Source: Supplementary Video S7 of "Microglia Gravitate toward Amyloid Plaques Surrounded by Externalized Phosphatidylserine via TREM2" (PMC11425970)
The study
The authors grow microglia from human induced pluripotent stem cells, alone or with neurons or brain organoids, and ask how the lipid phosphatidylserine (PtdSer) and the receptor TREM2 relate to microglial uptake of amyloid-beta (Aβ). They compare cell lines of different TREM2 and APOE genotype.

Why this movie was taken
It tests microglia carrying APOE4 (ε4/ε4), cultured without neurons. Cells were given 2 µM oligomeric Aβ tagged with pHrodo, a dye that brightens in acidic compartments, for 30 min before recording. Left panel: -PtdSer. Right panel: +PtdSer (the methods give 1 µg/ml, added just before recording). Yellow is pHrodo-Aβ; grey is the transmitted-light image of the cells. Live wide-field time-lapse; printed total length 5 h 44 min 6 s, interval 3 min 25 s. Printed scale bar 50 µm. The file opens with a title card.

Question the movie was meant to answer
How does the yellow Aβ signal in APOE4 microglia behave over time, and does it differ with and without added PtdSer?

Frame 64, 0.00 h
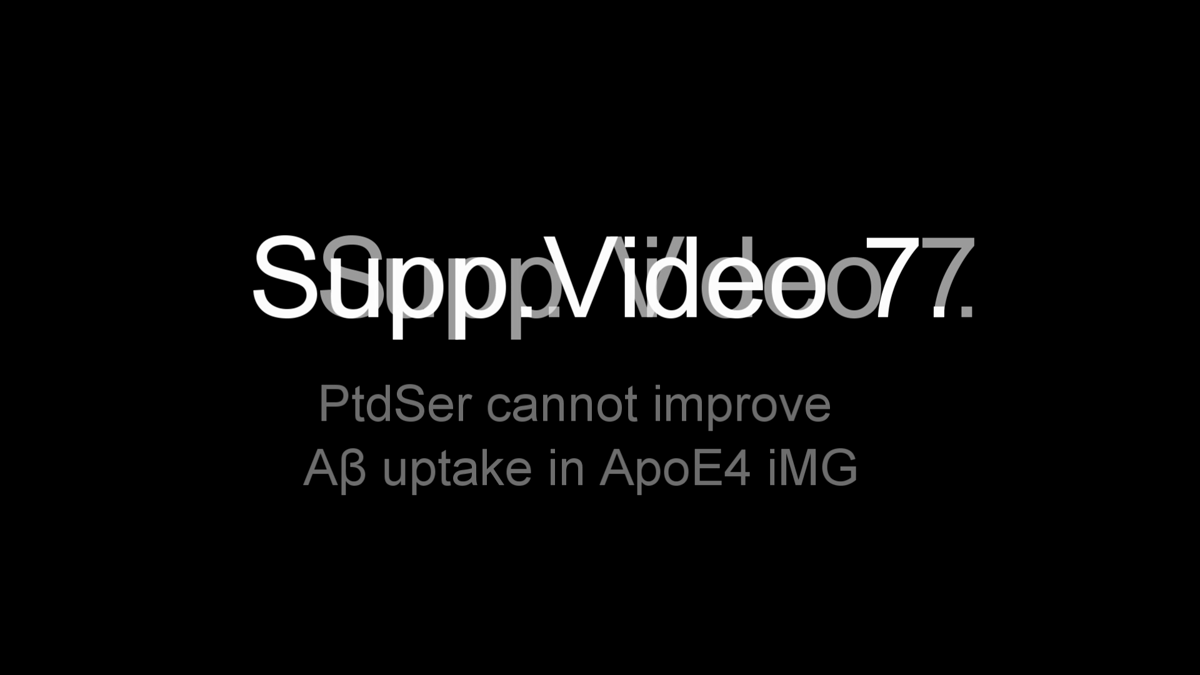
Human iPSC-derived microglia, the brain's resident phagocytes, are the system here. Microglia bind oligomeric Aβ at the surface, engulf it, and pass it through endosomes that acidify and fuse with lysosomes, where proteases work to degrade it. pHrodo is dim at neutral pH, so its signal mainly reports Aβ that has reached acidic compartments. Brightness therefore combines uptake, acidification and loss of cargo, and is not a pure measure of engulfment.

PtdSer normally sits on the inner leaflet of the plasma membrane. When exposed on dying cells or stressed synapses, it acts as an "eat-me" cue recognised by several receptors, including TREM2. APOE carries lipids and also binds TREM2, and in other studies APOE4 microglia show lipid build-up and weakened clearance. With no neurons present, the culture lacks neuronal PtdSer, so the added lipid tests whether that cue alone can raise Aβ handling in ε4/ε4 cells.

The cells' state cannot be judged yet, because only the title card is visible. Its statement that PtdSer cannot improve uptake is the authors' conclusion, still to be checked. Since Aβ was given 30 minutes before recording, some cells could already hold acidified cargo when they first appear, so the starting signal in each panel will matter.

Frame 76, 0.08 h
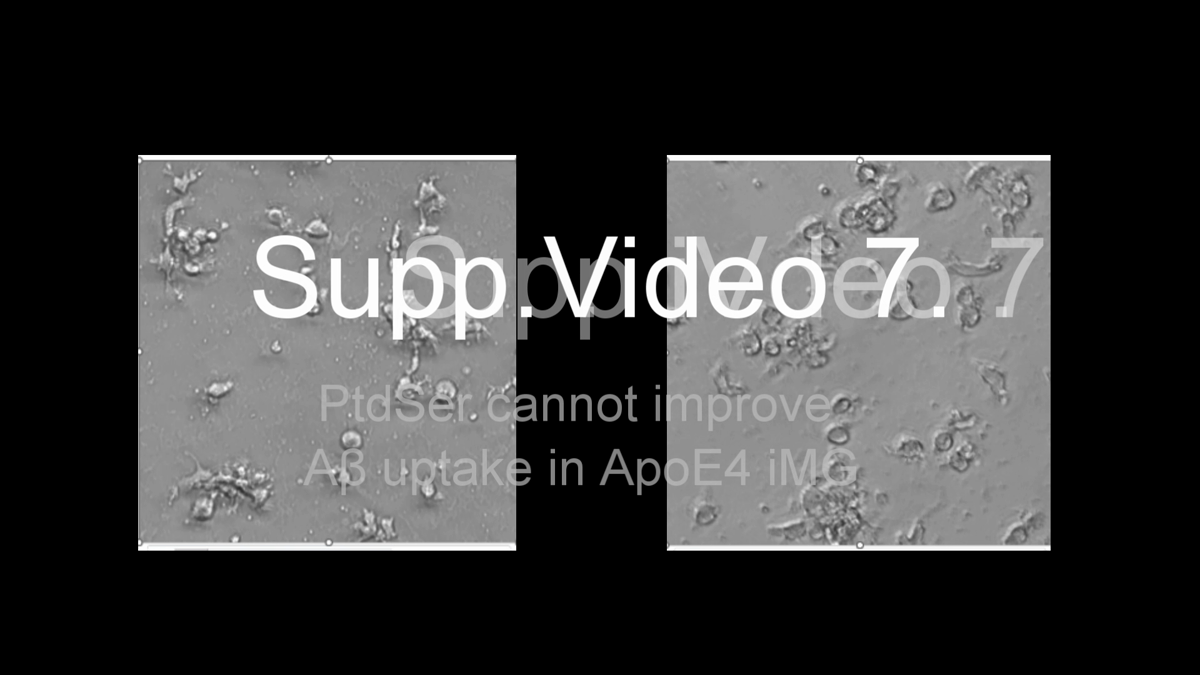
The APOE4 microglia come into view with no visible pHrodo-Aβ signal in either condition, although they have had Aβ for about 30 minutes. The cells have therefore probably not yet gathered enough Aβ in acidic compartments to show. Aβ that is still outside, bound to the surface or in near-neutral early endosomes would stay dim, so this doesn't rule out binding or early uptake. A high display threshold, or a fluorescence layer not yet shown under the title, could also hide weak signal.

In both cultures the microglia sit singly and in clumps, mixing rounded bodies with irregular or elongated cells that have ruffled edges or short processes. Ruffled edges suggest an active actin cortex, which microglia use to crawl and engulf, but rounding could also mean weak attachment or stress. The cells with PtdSer look rounder and more smoothly outlined, but with the lipid only just added and the optical contrast differing, this can't be called a PtdSer response.

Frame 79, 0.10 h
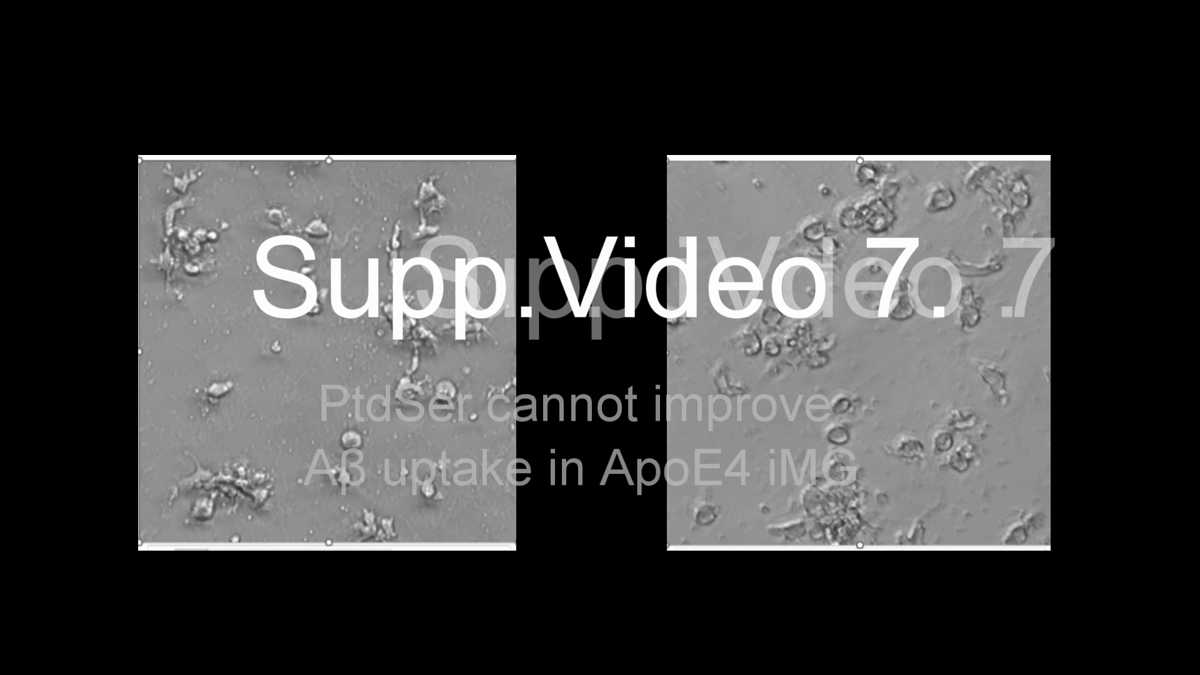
The APOE4 microglia show no visible change in either condition: every cell body, ruffled edge and clump keeps its outline and place, and no pHrodo-Aβ signal has appeared. This stillness says little about their behaviour. The labelled step is about a minute, shorter than the 3 min 25 s between recorded images, and only the title is moving, so this is probably the same opening image held on screen. Living microglia usually remodel their edges within minutes, but that can't be tested here, and neither immobility nor stalled uptake should be inferred.

The lack of signal is therefore not a second, independent sign of slow Aβ acidification. Both cultures remain at the starting state already described, and any effect of the added PtdSer is still untested.

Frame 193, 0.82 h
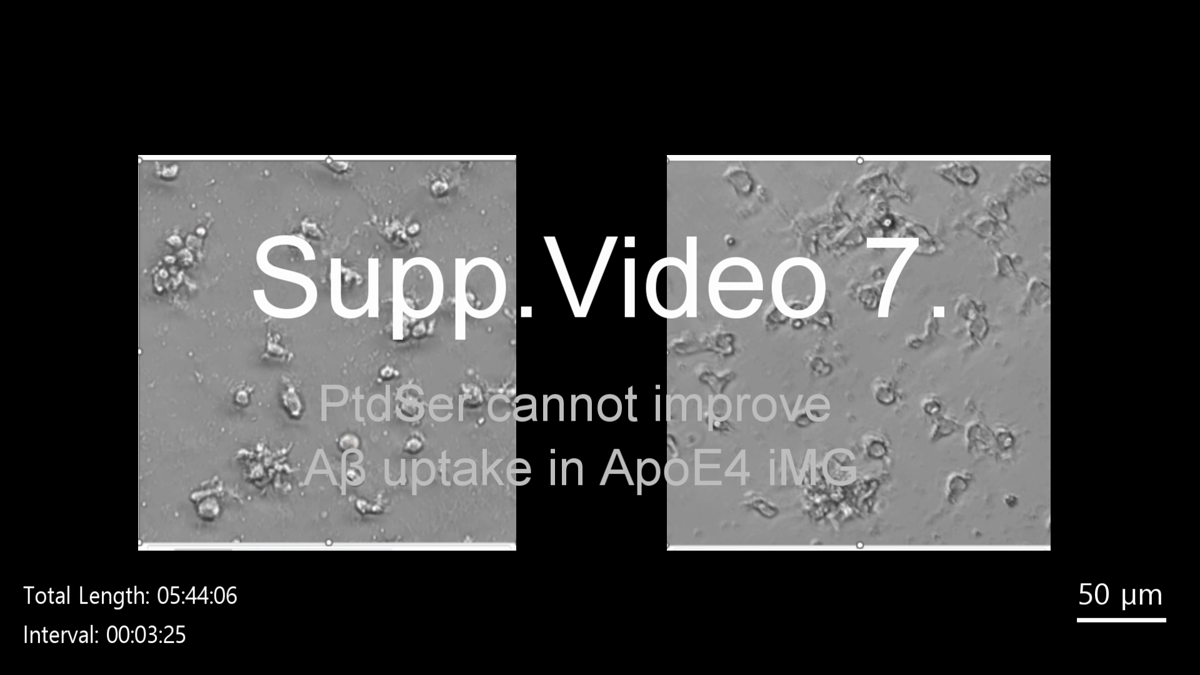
The APOE4 microglia are crawling and reshaping in both cultures, so the earlier stillness was indeed a held opening image. Without PtdSer, a spread-out group draws together into a compact rosette and single cells shift between clumps, while one round cell barely moves. With PtdSer, the central clump loosens and cells separate, some elongated or with short processes, while the large lower clump persists. Actin-driven protrusion and changing adhesion probably power this, so these cells do not look broadly immobile. The rounder look of the PtdSer cells noted at the start hasn't lasted, which weakens it as a lipid effect.

No pHrodo-Aβ signal appears in either culture, so motility is not yet accompanied by visible acidified cargo, though dim or undisplayed signal remains possible. The PtdSer culture moves first only because its playback starts about two recorded images (roughly 7 min) earlier. Counting recorded images, only about 20 min have passed without the lipid and 30 min with it, less than the label says, so the lack of signal is less of a delay than it seems.

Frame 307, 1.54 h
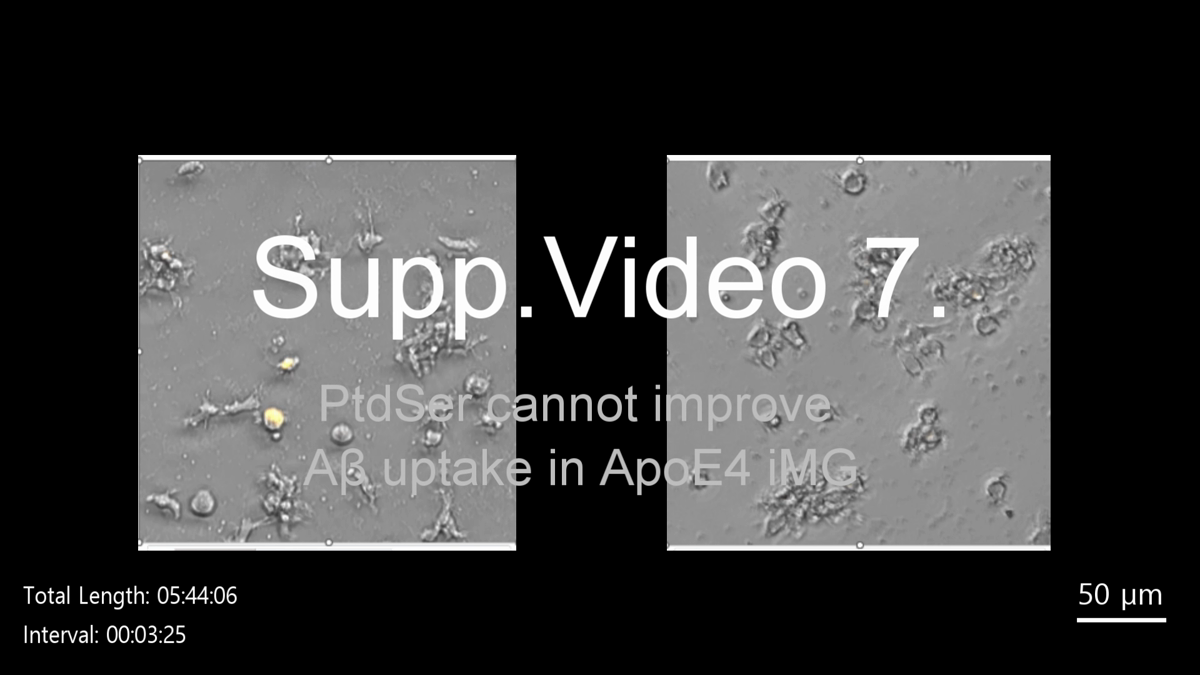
A few APOE4 microglia without PtdSer now hold enough Aβ in acidic compartments to show. pHrodo signal appears as faint points, first in the upper clump and then in a single round cell. That cell had been crawling: it reached the edge of a clump, rounded up while still ruffled, and lit about 17 minutes later. Its signal then spreads from a faint spot to most of the body over about another 17 minutes, and a smaller neighbour lights up too. Most cells stay dark, including other round ones, so roundness alone doesn't explain the signal. Such a rise is probably many loaded endosomes acidifying together, or one large engulfed load; because rounding came first, acidification of a dying cell is also possible.

With PtdSer, only tiny points emerge inside clumps, although this playback runs about 7 minutes ahead. So far the lipid gives no visible boost, but so few bright cells, and possibly different display settings, can't establish inhibition. These cells still crawl, and the earlier loosening has reversed as scattered cells gather into compact clusters, so weak signal isn't due to immobility.

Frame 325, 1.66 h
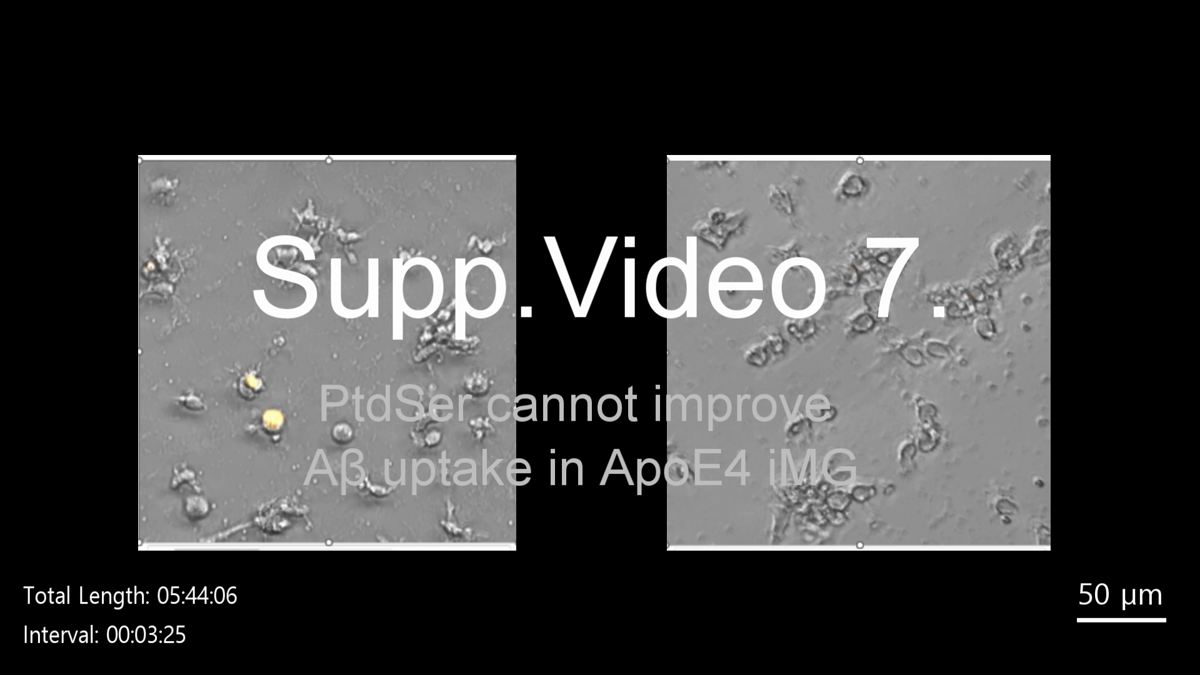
In the culture without PtdSer, an unlabelled APOE4 microglial cell appears to collect a pHrodo-bright body. The cell crawls up beside the small bright neighbour, whose signal narrows. By the end the signal lies within the outline of a rounded, ruffled cell, roughly 22 µm from where it began. Microglia engulf dying cells and debris, so this is probably capture of an Aβ-loaded cell or fragment. Attachment, overlap or the bright cell's own movement could look the same. If it is capture, this signal reflects transferred cargo rather than fresh Aβ uptake. The larger bright cell stays bright and nearly still, and most others remain dark.

With PtdSer, the compact clusters open again into chains and elongated cells, and cells emerge at the edge of the large clump. Their contacts are therefore reversible, yet pHrodo-Aβ remains limited to faint points, with no visible boost from the lipid. Their brief stillness at the end is just the normal gap before the next recorded image.

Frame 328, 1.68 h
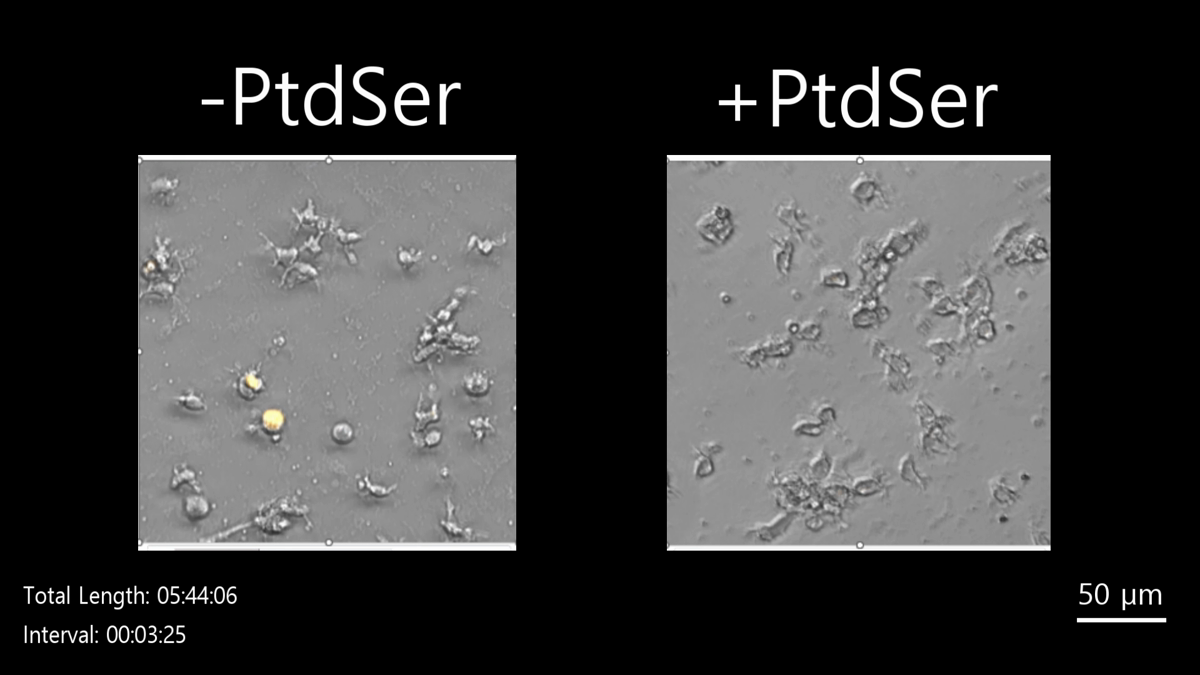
The APOE4 microglia with PtdSer rearrange across the whole field. The central clump draws out into a ragged chain, the cluster beside it opens into looser cells, and the group near the upper edge tightens, while the large lower clump persists. Many outlines become more ruffled, consistent with active actin-driven protrusion. All of this separates two consecutive recorded images, 3 min 25 s apart, and the amount of change is typical of the steps around it, so it shows how fast these contacts normally turn over. The faint pHrodo-Aβ points inside the clumps drop almost out of view, but a weak speck remains in a single cell beside the central chain. With signal this close to the display limit and the cells moving, this can't be called degradation of Aβ or loss of acidity. The lipid still gives no visible boost.

Without PtdSer, the cells hold their shapes because no new image has been recorded yet. The two bright bodies remain, and with the title gone a faint point shows in one elongated cell, so it is not necessarily new.

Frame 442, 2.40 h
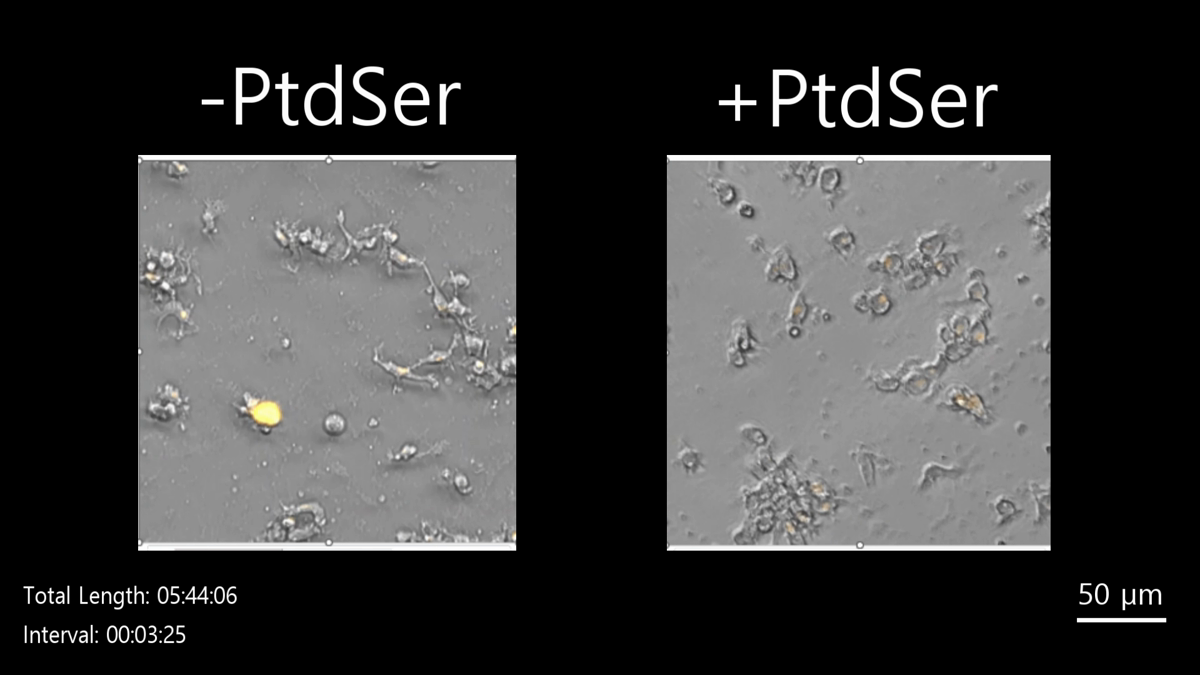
More APOE4 microglia now carry visible acidified Aβ in both cultures, consistent with gradual endolysosomal accumulation. Without PtdSer, small pHrodo points appear in several crawling and elongated cells, probably clustered endolysosomes, while the upper and right groups link into a long chain. With PtdSer, weak signal appears over the same period in the large lower clump and in several separate or loosely grouped cells. Leaving aside the bright bodies, the two fields now hold similar numbers of points, all of them dim. The lipid therefore shows no clear boost, though display settings and optics may differ.

The earlier suspected capture now looks more like carrying or attachment than engulfment: a cell stretches away and detaches, leaving its bright body against the large bright cell. The two merge in outline and brighten, so this spot shouldn't be read as typical uptake. A nearby round cell stays dark. Another, at lower left, is contacted by a microglial cell and lost inside a ruffled cluster, possibly engulfed, though overlap or reshaping would look similar.

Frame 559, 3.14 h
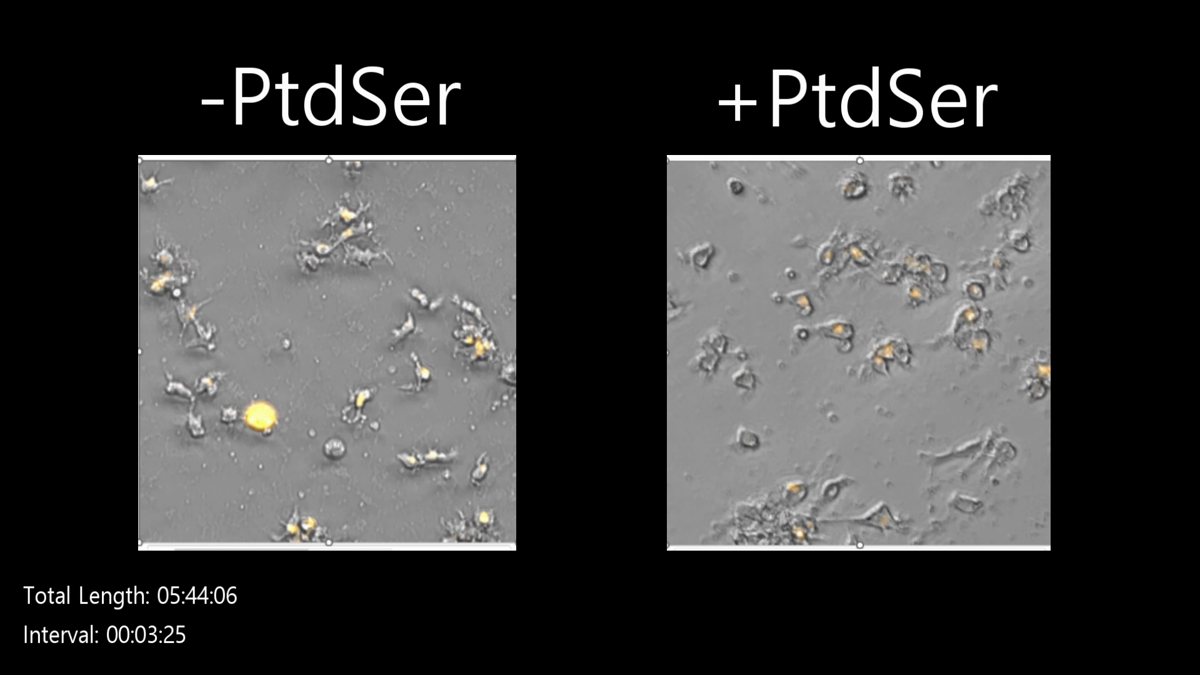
More APOE4 microglia are concentrating Aβ in acidic compartments, with pHrodo signal rising in both cultures. Without PtdSer, faint specks become compact spots in many cell bodies, as the long chain breaks into small groups and single crawlers. One elongated cell leaves the right-hand group and carries its spot along, so this cargo is held by the cell, probably in clustered late endosomes and lysosomes. On reaching the still, dark round cell, it appears to push that cell about 14 µm, which suggests weak attachment; no engulfment follows yet.

With PtdSer, central cells also gain distinct spots while regrouping, and the large lower clump thins. Their brightest ordinary spots match those of the other culture, but signal fills a smaller share of the area covered by cells (about 3% against 4%). Rising Aβ signal is therefore shared, and the lipid gives no boost.

The large bright cell stays bright, and the cell against it rounds up but remains dark, with no visible cargo transfer. The suspect lower-left cluster opens into ruffled cells, one with signal and none smoothly round, leaving engulfment possible but unproven.

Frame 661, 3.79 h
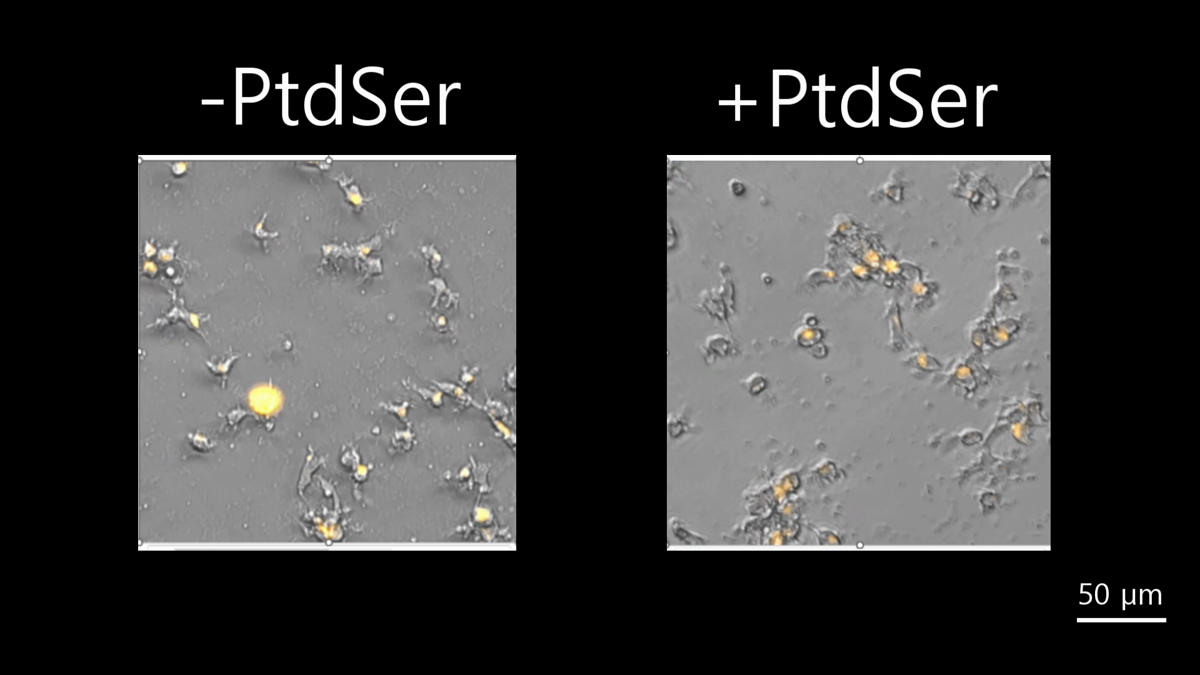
APOE4 microglia keep concentrating Aβ in acidic compartments in both cultures, and cells with PtdSer now show plainer loading. Their central cells gather into a cluster with several compact pHrodo spots, and the lower clump also brightens, while several cells stay dark. Leaving aside the one very bright cell, signal now fills about 5% of the area covered by cells in both cultures, so those with PtdSer have caught up, but no lipid boost is evident.

Without PtdSer, two separating cells stay joined by a thin strand about 30 µm long, which then disappears. It is probably a retraction fibre or intercellular bridge; no cargo visibly travels along it. A lightly loaded cell contacts the large bright cell, then crawls away without an obvious gain, so contact alone doesn't transfer much acidified Aβ. The bright cell barely moves or dims, which would fit a dying, overloaded cell, but its viability is untested.

A loaded microglial cell again contacts the dark round cell, which shifts about 10 µm and finally looks less smooth. Engulfment is possible, but pushing or overlap would look similar.

